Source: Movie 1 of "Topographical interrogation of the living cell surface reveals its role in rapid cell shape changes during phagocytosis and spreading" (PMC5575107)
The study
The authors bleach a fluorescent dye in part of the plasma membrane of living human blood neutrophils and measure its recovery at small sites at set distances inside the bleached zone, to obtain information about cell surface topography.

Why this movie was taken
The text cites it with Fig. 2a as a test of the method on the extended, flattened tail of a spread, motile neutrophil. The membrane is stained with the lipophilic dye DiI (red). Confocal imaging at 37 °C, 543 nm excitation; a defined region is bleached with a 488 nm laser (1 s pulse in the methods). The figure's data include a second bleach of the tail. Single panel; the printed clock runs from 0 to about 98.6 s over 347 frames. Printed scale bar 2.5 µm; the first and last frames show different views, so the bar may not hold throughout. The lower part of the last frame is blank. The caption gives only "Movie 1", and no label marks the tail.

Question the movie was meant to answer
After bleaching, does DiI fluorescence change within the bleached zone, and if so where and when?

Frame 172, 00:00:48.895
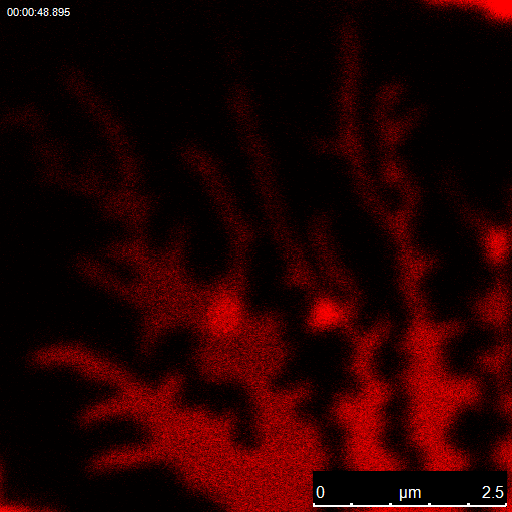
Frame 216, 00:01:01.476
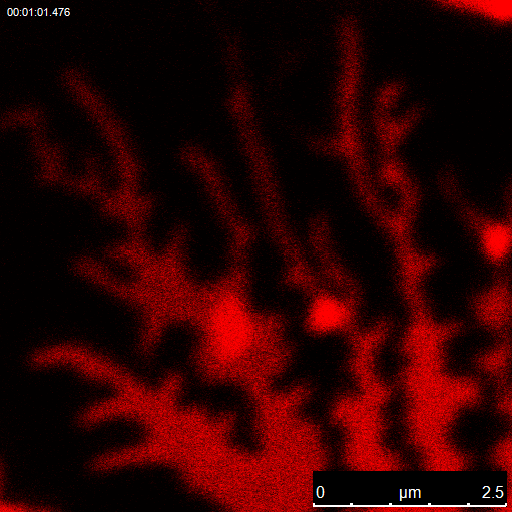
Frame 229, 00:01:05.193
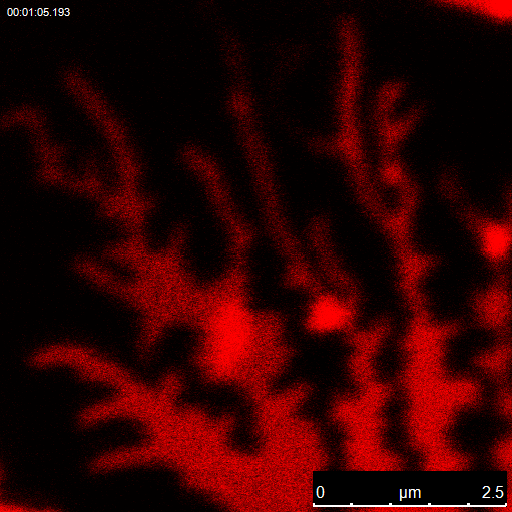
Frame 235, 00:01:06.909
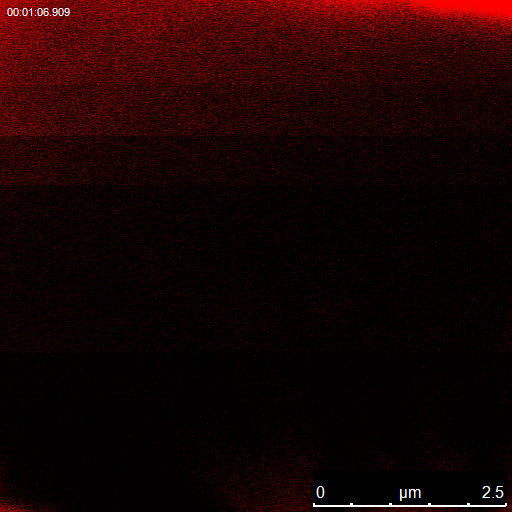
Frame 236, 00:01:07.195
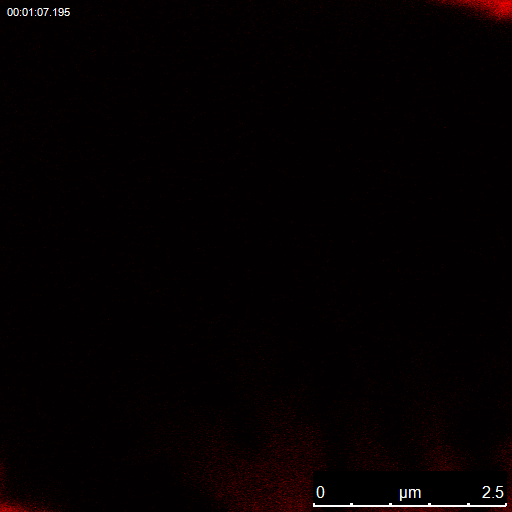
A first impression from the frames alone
A membrane-rich patch forms after the first bleach, elongates toward the body, then occupies a different place after the second bleach. Seen: a small bright spot emerges in the outer sheet by about 42 s and lengthens toward the body until 65 s. After the second bleach the signal returns as a broader, rounder patch closer to the body and spreads onto the rim of the hooked gap, which was dark in the first recovery. The spot's former outer part no longer stands out, while nearby forks stay still. Established: dye entering a fixed fold should label it in place and cannot put signal over bare substrate. Inference: extra membrane moved along an anchored sheet as a bleb, fold or fluid-filled swelling. Body-directed flow of the cortex or a pressure-driven swelling could carry it. It could be a way for a stuck tail to return membrane to the cell, or a response to the laser.

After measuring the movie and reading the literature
Laser-bleached cell tail grows drifting membrane swelling
In one movie of one white blood cell, three bright spots appeared in the stuck tail after it was bleached with a laser, and one of the three crept about half a micrometre toward the cell body while nearby branches stayed still; the bleach is the likely cause, but no unbleached tail was filmed to test that.

This is one cell in one movie, and no unbleached tail, depth stack or second marker exists, so cause and mechanism stay untested.

What is seen is solid. A neutrophil's flat, forked tail was loaded with a membrane dye and bleached twice. After the first bleach a patch appears in the outer sheet and reaches about twice the brightness of its surroundings. It is brighter than sheet nearer the dye source, so it is not simply dye arriving. Two smaller spots appear on neighbouring arms. None of the three sites stood out before: the pre-bleach views are soft, but the same measure applied to blurred post-bleach images still finds the patch at every blur tested and the spots at comparable blur.

The patch moves. At equal times after the two bleaches the outer site falls from 2.2 to 1.3 times the sheet, while the inner site rises from 1.2 to 2.5. The front advances first and the rear follows, about 50 pixels by centroid, while forks and field stay registered. A model of a fixed fold filling with dye gives an early shift too, but its rear stays still and its centre soon stops.

Three corrections to the first reader: the second bleach does not relocate the patch, because the front is continuous across it; the rim it later covers was already sheet-bright, so spread over bare glass is not shown; and only one of three spots travels far.

The best explanation is inferred: bleaching dye-filled membrane provokes a bulge or fold that collects membrane and creeps bodyward. Timing at three sites and a widening gap nearby support a laser trigger; light can add membrane area in model vesicles. Against a simple growth story, all three sites brighten gradually after both bleaches, so slow dye entry contributes, and a slow-pocket model was not completed. A natural swelling that coincided remains possible.

The source paper, in the parts read, reports none of this; it finds no significant variation in the tail, and Fig. 2a shows smooth curves from what seems to be another recording. Movie 2 has no flat tail and is one bleach replayed, so repetition cannot be tested. The nearest known events are bulges that form on retraction fibres and move along them. What is left as new is a travelling patch within a tail sheet, in one cell. It is mainly a caution: bleaching may alter the topography this method measures.

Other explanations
1. Natural tail event (retraction swelling, cortical flow, migrasome-like bulge) that coincided with the bleach: about 0.20. For: such bulges and their travel along fibres are known (PMC11900186, PMC9950420). Against: three sites within seconds of the bleach; no control exists to exclude it.
2. Fixed fold or pocket, already present, filling with dye: about 0.08 for the main patch; open for spots 2 and 3 as slow pockets formed after the pre-bleach frames. For: ratios climb after each bleach; my fixed-fold diffusion model also shows an early centroid shift, 57 to 66 px by 17 s. Against: in that model the rear stays fixed at 30-31 px and the centroid stops at 67, whereas the real rear goes 16 to 57 px; and the site differs at matched times. The slow-pocket version of the model crashed and was not completed.
3. Debris, another cell's membrane or an internal vesicle entering the focus: about 0.05. For: spots 2 and 3 are compact. Against: the main patch grows from a small spot inside the sheet; no z-stack.
4. Drift, focus, splicing or display artefact: about 0.02. Against: checks. Some patch-core pixels are clipped late in recovery 1 (26%), which understates peak brightness.

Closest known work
Nearest: PMC11900186 (passages opened). Retraction fibres under hypotonic load form bulges within tens of seconds, over 80% at junctions; in DiI-C12 model tubes, bulges move to and merge with the junction. Same: membrane bulges on tail structures, similar dye, timescale, movement. Differs: thin tubes, tension or osmotic trigger.
PMC9950420 (passages opened): puncta move along retraction fibres and coalesce into swellings; swellings on model tubes carry DiI-C12 and move. Same differences.
PMC8323123 (passages opened): light-driven peroxidation buds model vesicles in seconds; different sensitiser, no travel.
PMC5709380 (passages opened): pressure-driven bleb growth at weakened cortex; no travelling patch in a sheet.
PMC5575107 is the source. Left as new: a discrete patch travelling within a flat neutrophil tail sheet after a membrane-dye bleach, in one cell. Ten searches of titles and abstracts found no such report; that is weak evidence of absence.

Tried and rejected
Drift and focus: rejected. Dye gradient alone: rejected. Fixed, instantly filling fold: model does not reproduce the rear movement. Slow-pocket model: failed to run, undecided. Missed in a soft-focus pre-bleach view: rejected for the main patch at all tested blurs, and for the spots in near-focus frames 66-74. Relocation by the second bleach: rejected, front continuous. Spread over bare substrate: not established. Not used: comparison strips crossing edges, the fork 'control' in a check (drifts as its fork fills), the Movie 2 arc profile in a check (spoiled by border). The polynomial fit has scatter up to 0.34 late and is unreliable just after bleaching; checks carry the motion claim without it.

